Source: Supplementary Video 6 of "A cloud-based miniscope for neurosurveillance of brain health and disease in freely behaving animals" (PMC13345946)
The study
The authors built a head-mounted, internet-operated miniature microscope (CloudScope) and use it to image the brains of freely behaving mice through a cranial window, in health and in seizure and brain tumour models.

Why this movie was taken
It shows raw 24-h data from one representative mouse, apparently a healthy one. The circular view is about 3 mm wide, over motor and somatosensory cortex. Channels are acquired in turn, about every 5 s. Panels, left to right: a, FL, fluorescence of virally delivered GCaMP6s, a calcium reporter of neuronal activity (black low, green high); b, reflected green light, 530 nm, absorbed by haemoglobin, so blood vessels appear dark (black low, white high); c, reflected 680 nm laser light, same grey scale; d, CBF, cerebral blood flow from laser speckle contrast (arbitrary units; blue low, red high). A clock in each panel runs from 00 hr 00 min 00 sec to 23 hr 59 min 55 sec. The caption gives 1 min of data per second of video, but the file may repeat or skip frames; use the clock. Scale bar 500 µm.

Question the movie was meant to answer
What do the four signals look like over a day of recording, and how, if at all, do they change?

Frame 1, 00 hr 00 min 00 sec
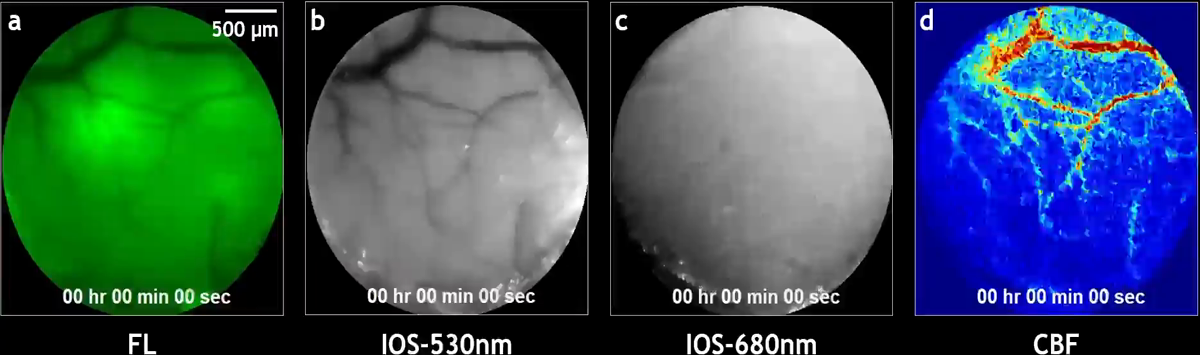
The cortex under this window is a coupled system of neurons, glia and blood vessels. Firing neurons admit calcium, which brightens GCaMP6s. From other work, active neurons and astrocytes signal to arteriolar smooth muscle, which relaxes and raises local flow within seconds, while arousal and sleep shift activity, vessel tone and blood volume over minutes to hours. The recording asks how these signals behave together across a day in a freely moving mouse.

At the start, the cortex is perfused through an intact pial network. Haemoglobin makes the large trunk and its branches dark at 530 nm, and they also shadow the GCaMP6s signal. They nearly vanish at 680 nm, where haemoglobin absorbs weakly. The same trunk and loop carry the highest flow index, finer branches less, and the capillary-fed tissue between them least. One broad vessel near the window's edge is dark at 530 nm yet registers only modest flow, so it may be a slower vein or simply out of focus.

GCaMP6s is brightest in a broad patch beside the trunk. This probably reflects denser viral expression as much as activity; only change over time can separate them. A single frame cannot reveal whether the mouse is awake or asleep.

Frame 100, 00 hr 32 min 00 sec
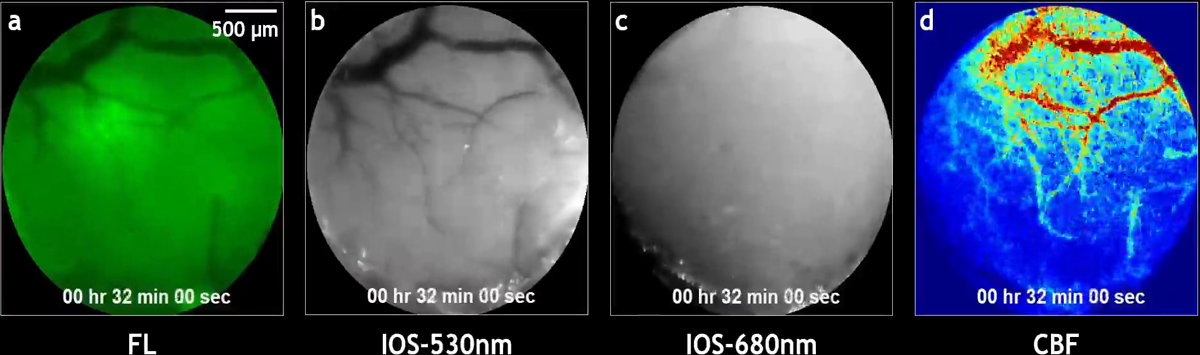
The cortex has moved into a higher-flow state and is now leaving it. The flow index flickers over the first ten minutes, then climbs in the trunk, loop, fine branches and the capillary-fed tissue between them. It peaks near 29 min, and by 32 min the tissue enclosed by the loop has lost about half of that peak. So shared a rise suggests widespread arteriolar relaxation or faster inflow rather than local recruitment by one active patch. This movie shows no behaviour, but the study's behaviour track, which matches this recording in time, scores the mouse as running for much of about 10 to 30 min. In other awake mice, running dilates cortical arteries and raises calcium in pyramidal neurons (PMC7556878). Movement can also raise a speckle-based index.

GCaMP6s fluctuates instead of simply opposing flow. The patch is about 9% brighter at 8 min, flares again near 24 min, is close to its starting level at the flow peak, and has dimmed about 12% from the start by 32 min, as flow falls. Less calcium activity as running ends is the likeliest cause; early bleaching could add. The pial vessels keep their layout, the 530 nm tissue changes only slightly, and 680 nm hardly at all.

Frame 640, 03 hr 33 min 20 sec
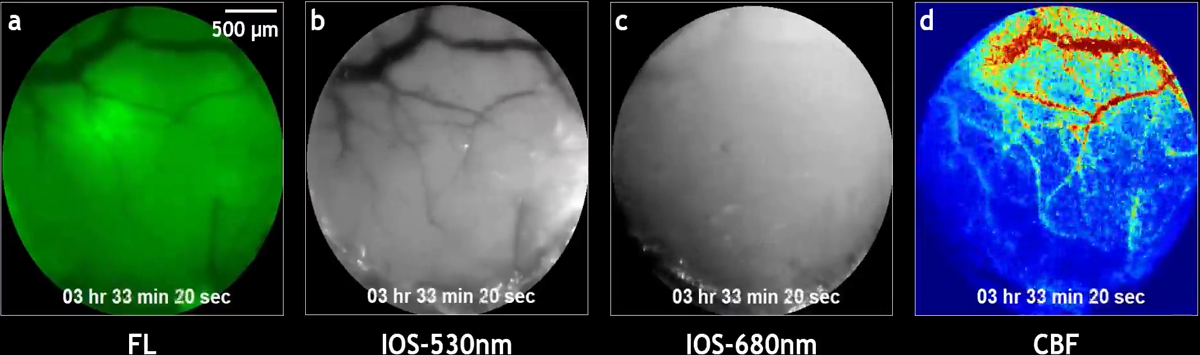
The cortex settles into a quiet low-flow state broken by brief, window-wide bouts, then becomes active again. The flow index drifts down in vessels and tissue to about 1 h and mostly stays low. Near 1 h 36 min, 1 h 57 min and 2 h 21 min it jumps by roughly 40 to 70% in tissue and is back down at the next view, under three minutes later. In each bout the 530 nm tissue darkens 8 to 10% and the loop's left arm looks broader, so extra haemoglobin and probably dilation accompany the flow. The study's behaviour track scores the mouse as minimally mobile then. REM sleep is a candidate, because in other mice it dilates arterioles and raises blood volume well beyond waking levels (PMC7758068), but nothing here stages sleep.

From about 2 h 40 min the mouse is scored as intermittently running, and flow is raised more often, peaking in tissue near 3 h 31 min and easing by 3 h 33 min.

GCaMP6s is dimmest from about 35 to 50 min, recovers by 55 min, and is brightest during the active spell near 3 h 15 min, some 15% above its quiet level. It dims 5 to 7% in the first two bouts, no more than added absorption by haemoglobin could produce. That recovery argues against bleaching alone. A dip of about 6% at 680 nm near 1 h 25 min is strongest at the window's margin, so illumination is a likelier cause than oxygenation.

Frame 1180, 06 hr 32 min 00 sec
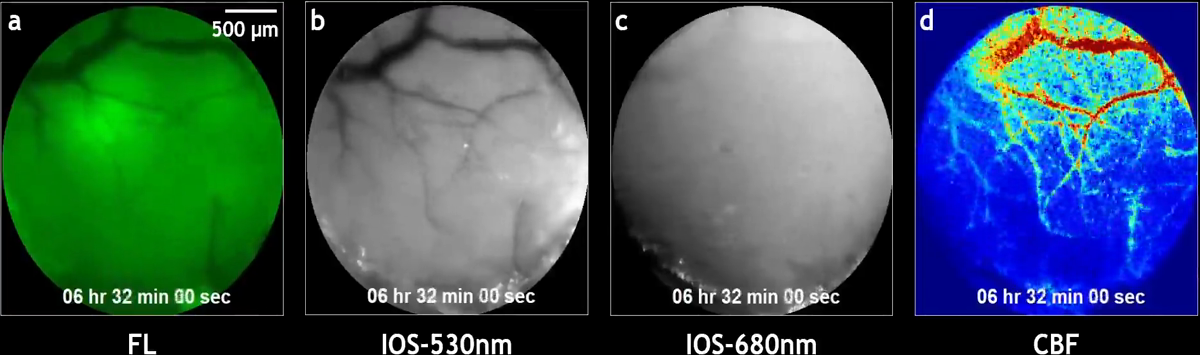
The cortex leaves its quiet state for a short active spell and later a longer one. Near 4 h 32 min flow rises in the trunk, loop and tissue while GCaMP6s brightens about 11% in the patch and more weakly beyond it; both are lower by about 5 h. From about 5 h 30 min to 6 h 18 min flow stays raised in vessels and tissue, peaking near 5 h 46 min at roughly twice its quiet tissue level, and GCaMP6s flares repeatedly, near 5 h 43 min, 5 h 57 min and 6 h 10 min. The study's behaviour track scores intermediate movement in the first spell and intermediate movement with running in the second. Active neurons and arousal probably relax arterioles together here, although movement can inflate the grainy tissue index.

Two brief bouts differ. Near 4 h 10 min and 5 h 20 min, with the mouse scored as minimally mobile, flow rises for a single view as the 530 nm tissue darkens about 9% and the loop's left arm broadens, while GCaMP6s dims, by about 7% in the second. A blood-volume surge, perhaps in REM sleep, could cause this dimming by absorption.

By 6 h 32 min flow is low and the fine branches are distinct. The patch stays in place and recovers after each dip, so a fixed expression pattern is being scaled by activity and absorption.

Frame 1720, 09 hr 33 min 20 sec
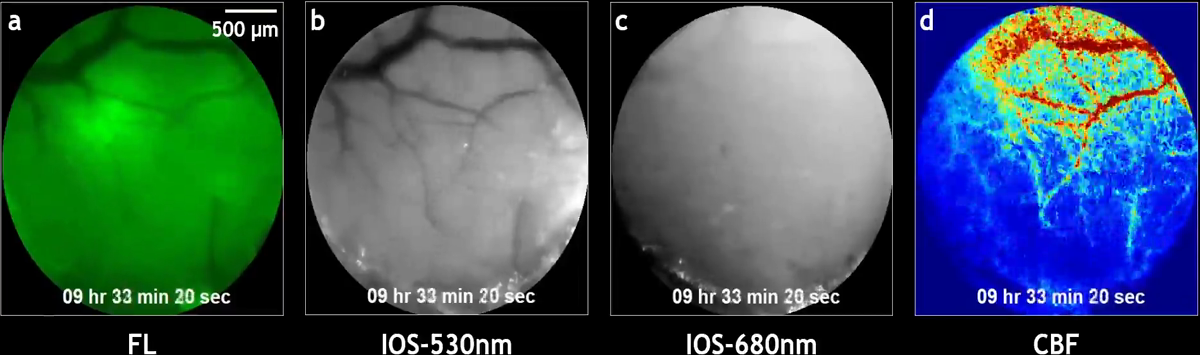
The cortex alternates between two kinds of flow rise. Brief bouts near 6 h 34 min, 6 h 48 min and 8 h 40 min lift flow in vessels and tissue for a single view as the 530 nm tissue darkens about 9% and the loop's left arm broadens, so extra blood volume and probably dilation accompany them. GCaMP6s does not brighten in these bouts and dims about 7% in the last, which haemoglobin absorption could explain. The mouse is scored as minimally mobile around the first and last, so a sleep event such as REM is possible.

Other rises come with calcium. After a trough near 7 h 33 min, flow surges near 8 h 7 min as the patch brightens. From about 8 h 45 min flow is raised often, and near 9 h both flow and GCaMP6s peak together, the patch about 15% above its quiet level. The study's behaviour track scores running near 8 h, 9 h and from about 9 h 20 min, so aroused neurons and relaxing arterioles are the likely pair, with some inflation of grainy flow by movement.

At 9 h 33 min tissue flow has just eased while the loop's right arm stays high. The thin branch running from its junction toward the trunk rises and fades with the tissue around it, so it is not recruited on its own. The 680 nm signal rises slightly through the active spell.

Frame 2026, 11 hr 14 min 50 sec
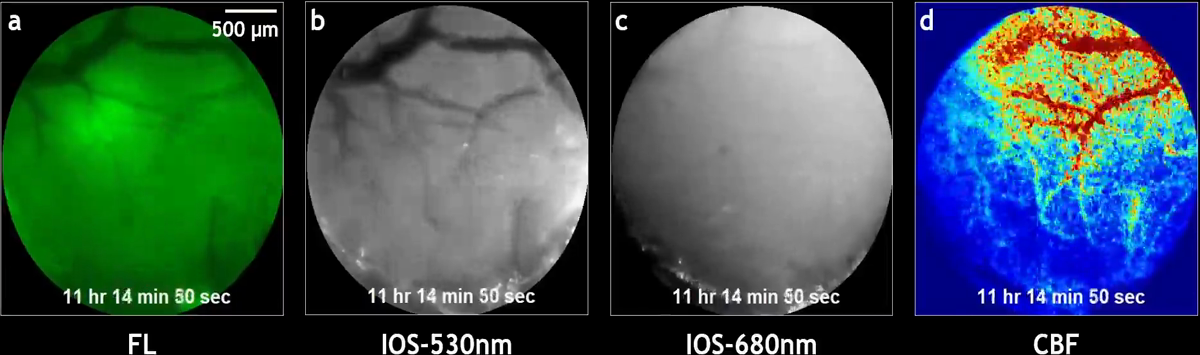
The cortex swings repeatedly between flow states, goes quiet, then makes one brief, strong bout. Flow is high near 9 h 42 min, low by 9 h 55 min, and rises again in a series of peaks near 10 h 6 min, 10 h 11 min, 10 h 32 min and 10 h 43 min with lows between them. The study's behaviour track scores running and then intermediate movement over this time, so shifting arousal probably drives the swings. From 10 h 45 min the mouse is scored as minimally mobile and tissue flow stays low, yet the trunk, loop and fine branches remain distinct, so pial conduits stay perfused. The broad edge vessel and the thin branch toward the trunk follow the swings, which favours shared arteriolar tone or systemic drive over local recruitment.

At 11 h 15 min vessels and tissue rise together by about 70%. The 530 nm tissue darkens about 10% and the loop's left arm broadens, so more blood volume and probably dilation accompany this bout. It comes during stillness, so body movement is a weak explanation; REM sleep is possible but unproven.

GCaMP6s is brightest near 9 h 52 min, about 10 to 15% above its quiet level, fluctuates through the later peaks, then steadies. The patch shows no change at the final bout, despite probable extra absorption. The 680 nm signal stays nearly steady.

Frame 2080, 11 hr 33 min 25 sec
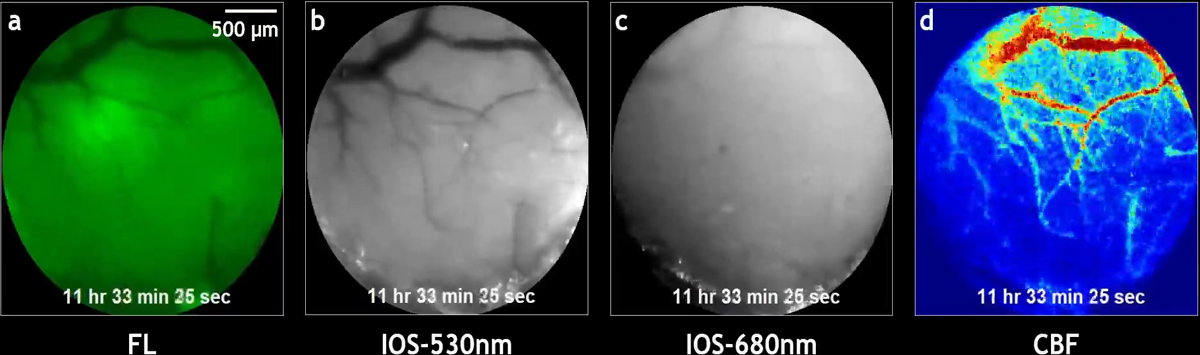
The cortex drops out of its high-flow bout at once and then holds a quiet state. The flow index in the tissue around the trunk and loop collapses by 11 h 17 min, less than three minutes after the surge. The loop's right arm also loses over a quarter of its index but stays well above tissue, while the trunk stays near the top of the scale. A smaller rise near 11 h 23 min subsides by 28 min; after that, vessel and tissue flow vary only slightly.

The 530 nm tissue lightens by about 10%, back to its level before the bout, and the loop's left arm narrows again. Extra blood and dilated vessels therefore came and went together, and arteriolar smooth muscle probably regained its tone within minutes. In other mice, arterioles dilated during REM sleep constrict back within seconds of waking (PMC7758068), so the end of a REM episode would fit, though nothing here stages sleep. The study's behaviour track scores the mouse as minimally mobile throughout, which makes movement an unlikely cause of the surge.

Fine branches and the broad vessel near the edge remain traceable, so their perfusion persists. GCaMP6s changes little through the fall, so calcium activity shows no matching collapse, and 680 nm stays nearly steady.

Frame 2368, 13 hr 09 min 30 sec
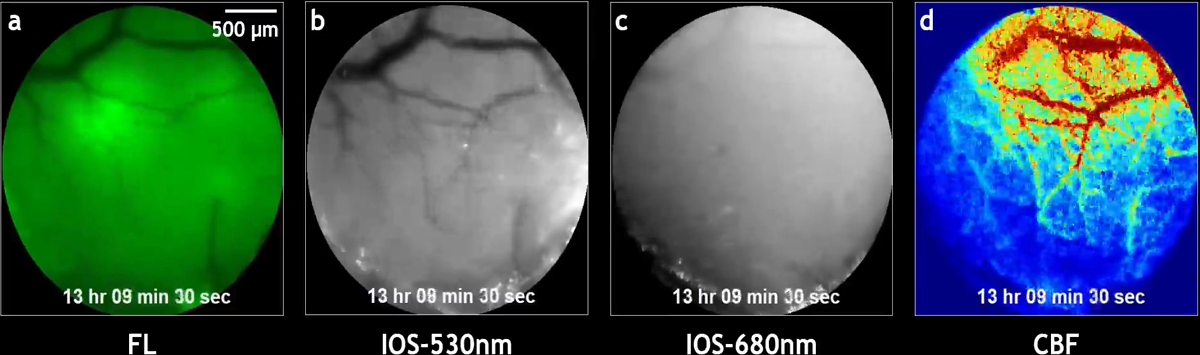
The cortex stays quiet apart from two brief blood-volume bouts, then becomes active. Near 11 h 36 min and 12 h 2 min flow jumps by about half or more across vessels and tissue for a single view and is gone at the next, as the 530 nm tissue darkens about 9 to 10%. GCaMP6s dims in the first by about 6%, no more than haemoglobin absorption could produce. The mouse is scored as minimally mobile, so REM sleep is a candidate, unproven without sleep staging.

A second kind of rise follows. Flow climbs near 12 h 20 min and strongly near 12 h 30 min, falls abruptly by 12 h 33 min, is raised again from about 12 h 53 min, and at 13 h 9 min is high in the trunk, loop, descending branches and the tissue between them. GCaMP6s does not dim here: it is slightly raised near 12 h 30 min and about 13% above its quiet level at 13 h 9 min. The study's behaviour track scores intermediate movement in the first rise and the onset of running near 13 h, so arousal probably recruits neurons and relaxes arterioles together.

The 530 nm field is only slightly darker at the end. Fine branches remain traceable in the flow map, so motion blur alone is unlikely, though movement may inflate the grainy tissue index. The 680 nm signal changes little.

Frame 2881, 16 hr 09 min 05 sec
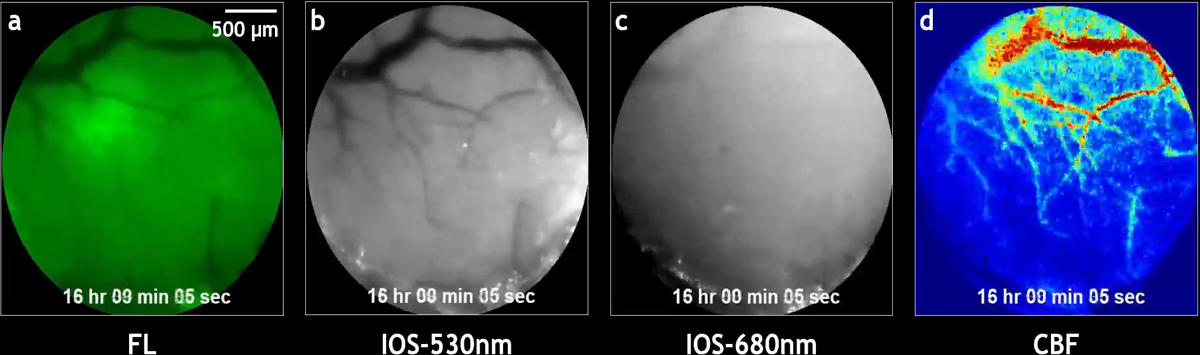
The cortex stays in an active, repeatedly high-flow state far longer than in earlier bouts, then drops to a low one. From 13 h 9 min to about 15 h 20 min tissue flow swings between roughly 1.3 and 2.4 times its quiet level, peaking near 14 h 5 min, then rises more patchily until about 15 h 50 min. By 16 h 0 min it has fallen back to its quiet level, with the trunk, loop, descending branches and broad edge vessel still perfused. The study's behaviour track scores repeated running until about 15 h 5 min, intermediate movement until nearly 16 h, then minimal mobility, so sustained arousal is the likely driver. Movement may inflate the grainiest peaks.

GCaMP6s is raised with flow for most of the running period, on average about 6% above its quiet level, and returns to that level by about 15 h 20 min while flow is still rising at times. The two therefore come apart at the end of the active period. The 530 nm tissue is darkest in several peaks from about 14 h 30 min to 15 h 10 min, consistent with added blood volume, and this absorption may help dim GCaMP6s.

A small flow void near 15 h 1 min to 15 h 4 min coincides with a bright reflective spot in the other channels and is gone by 15 h 7 min, so it is an obstruction, not ischaemia.

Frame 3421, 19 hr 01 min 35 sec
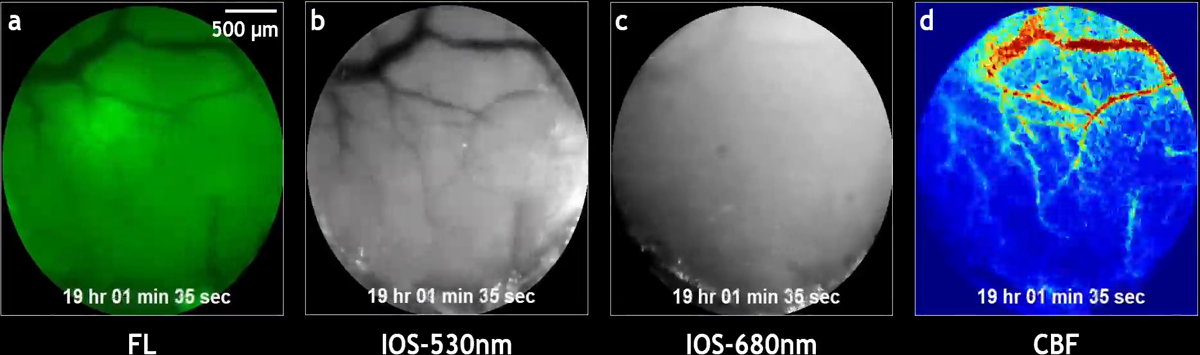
The cortex spends most of this interval in a low-flow quiet state, broken by brief blood-volume bouts and one active spell. Near 16 h 13 min, 16 h 53 min and 17 h 36 min the 530 nm tissue darkens about 9 to 10% for a single view as flow rises, and GCaMP6s dims about 4 to 6%, within what haemoglobin absorption could cause. The study's behaviour track places these bouts in or at the end of minimal mobility, shortly before movement is scored, so REM sleep ending in arousal would fit but is unproven.

The active spell runs from about 17 h 38 min to 18 h 3 min. Flow roughly doubles in the tissue near 17 h 46 min, with the trunk, both arms of the loop and the branch descending from their junction, and GCaMP6s rises with it, about 15% above its quiet level. Running is scored in this spell, so aroused neurons and relaxing arterioles probably act together. Both signals are down by 18 h 10 min. A shorter flow rise near 18 h 34 min comes with 7% darkening at 530 nm and no clear change in GCaMP6s.

By 19 h 1 min tissue flow is low and GCaMP6s is at its quiet level. Isolated flares of the patch near 16 h 42 min and 17 h 6 min, the second without a flow rise, show that calcium need not be matched by flow. The 680 nm signal drifts only slowly.

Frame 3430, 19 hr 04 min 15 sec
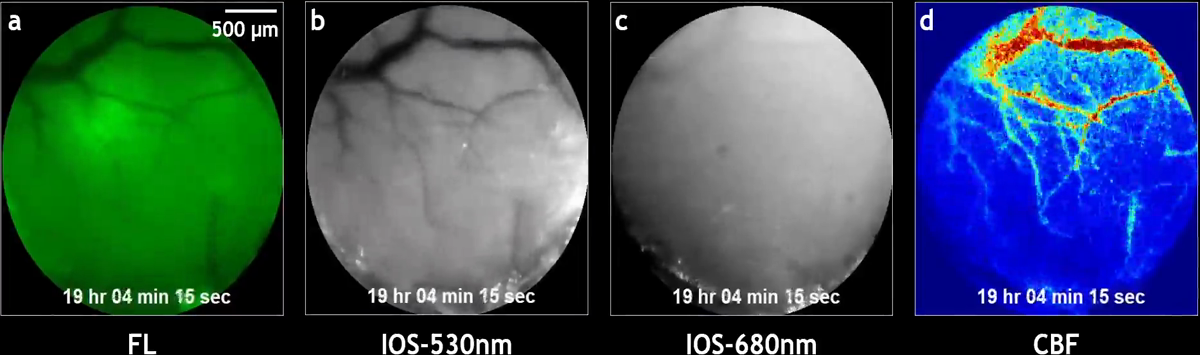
The cortex stays in its low-flow quiet state over these few minutes, with no new bout. The trunk keeps a high flow index, the tissue around and below the loop stays low, and the right arm of the loop weakens slightly while remaining the strongest vessel after the trunk. The long descending branches and the oblique link between them stay traceable, so their perfusion persists. The study's behaviour track scores the mouse as minimally mobile, which fits low, steady flow.

GCaMP6s is unchanged in the patch and differs by only about 1% around it, and the 530 nm tissue and 680 nm signal are also nearly the same. Neither calcium activity nor blood volume therefore changes visibly here. Small differences in how crisp fine vessels look between the two views do not go with a change in flow, so sharpness is a poor sign of flow state.

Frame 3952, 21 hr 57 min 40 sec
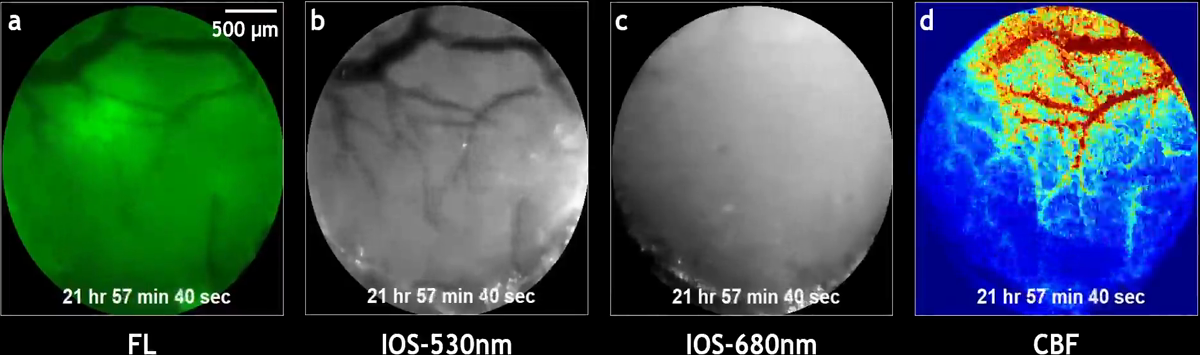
The cortex makes a modest flow rise, returns to low flow, then enters a longer active state that ends with a surge of blood volume. The flow index climbs in vessels and tissue from about 19 h 47 min to 20 h 8 min, rises once more near 20 h 21 min as the GCaMP6s patch brightens about 10%, and is low again by 20 h 29 min. From about 21 h 8 min it rises repeatedly, peaks in tissue near 21 h 38 min at over twice its quiet level, and at 21 h 58 min is still high in the trunk, loop, the branch descending from the junction and the surrounding tissue. The study's behaviour track scores intermediate movement for the first rise, then intermediate movement with running near 21 h 40 min, so arousal is the likely driver. The thin branch toward the trunk rises together with the tissue around it.

At 21 h 58 min the 530 nm tissue is about 10% darker than its recent level and the loop's arms look darker and broader, which fits more haemoglobin and dilation. Pial vessels remain crisp, so gross defocus is unlikely, but movement may still inflate grainy flow.

GCaMP6s is slightly raised, by about 5%, near the 21 h 40 min flow peaks, and the patch does not dim at the end despite probable extra absorption, so its activity may be a little raised. The 680 nm signal changes little.

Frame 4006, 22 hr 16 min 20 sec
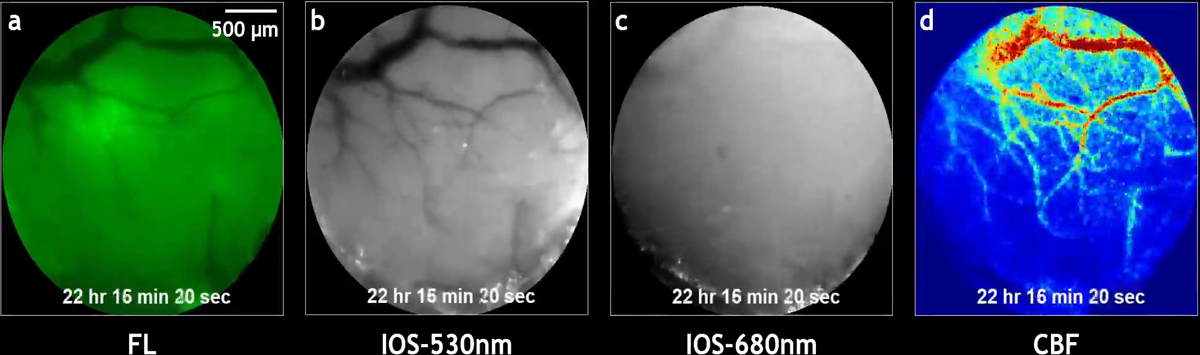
The cortex leaves its high-flow state within minutes and then fluctuates at a lower level. The flow index in the loop and surrounding tissue has already fallen by 22 h 0 min. It reaches a trough near 22 h 8 min, with small grainy rises near 22 h 6 min and 22 h 14 min, and is moderate to low at 22 h 16 min. The thin branch toward the trunk fades, while the loop, descending branches and broad edge vessel stay perfused.

The 530 nm tissue lightens and the loop's arms narrow, reversing the earlier change. This strengthens the case that extra haemoglobin, perhaps with slight dilation, accompanied the bout. Arteriolar smooth muscle probably regained tone as arousal or systemic drive eased. Fine vessels are also crisper, so movement or focus may exaggerate the narrowing.

GCaMP6s changes little and its patch remains bright, so the flow fall has no matching loss of calcium activity. The 680 nm signal stays nearly steady.

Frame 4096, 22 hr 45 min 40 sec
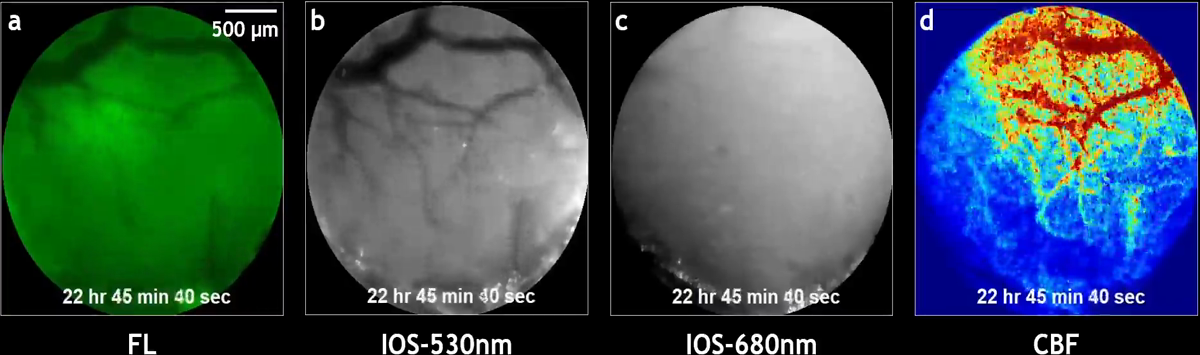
The cortex holds a low-to-moderate flow state until about 22 h 43 min, then enters a strong high-flow bout within less than three minutes. By 22 h 46 min the flow index has about doubled in tissue and is high in the trunk, loop and descending branches, and the thin branch toward the trunk rises with them. So broad a rise again suggests relaxing arterioles or a systemic surge.

The 530 nm tissue darkens about 12% and the loop's arms become darker and broader while staying well defined, so extra haemoglobin and dilated pial vessels accompany the flow. The study's behaviour track scores the mouse as minimally mobile, so movement is an unlikely cause. In other mice, REM sleep dilates arterioles over tens of seconds and raises blood volume far beyond waking levels (PMC7758068). REM sleep is therefore a good candidate, but without EEG or muscle recordings it is unproven.

GCaMP6s dims about 11% in the patch and around it, unlike in the 21 h 58 min bout. The fall is no larger than the darkening at 530 nm, so haemoglobin absorption could explain it without any fall in calcium activity. Similar flow states therefore need not share one cause: one came during an active period, the other in stillness. The 680 nm signal stays nearly steady.

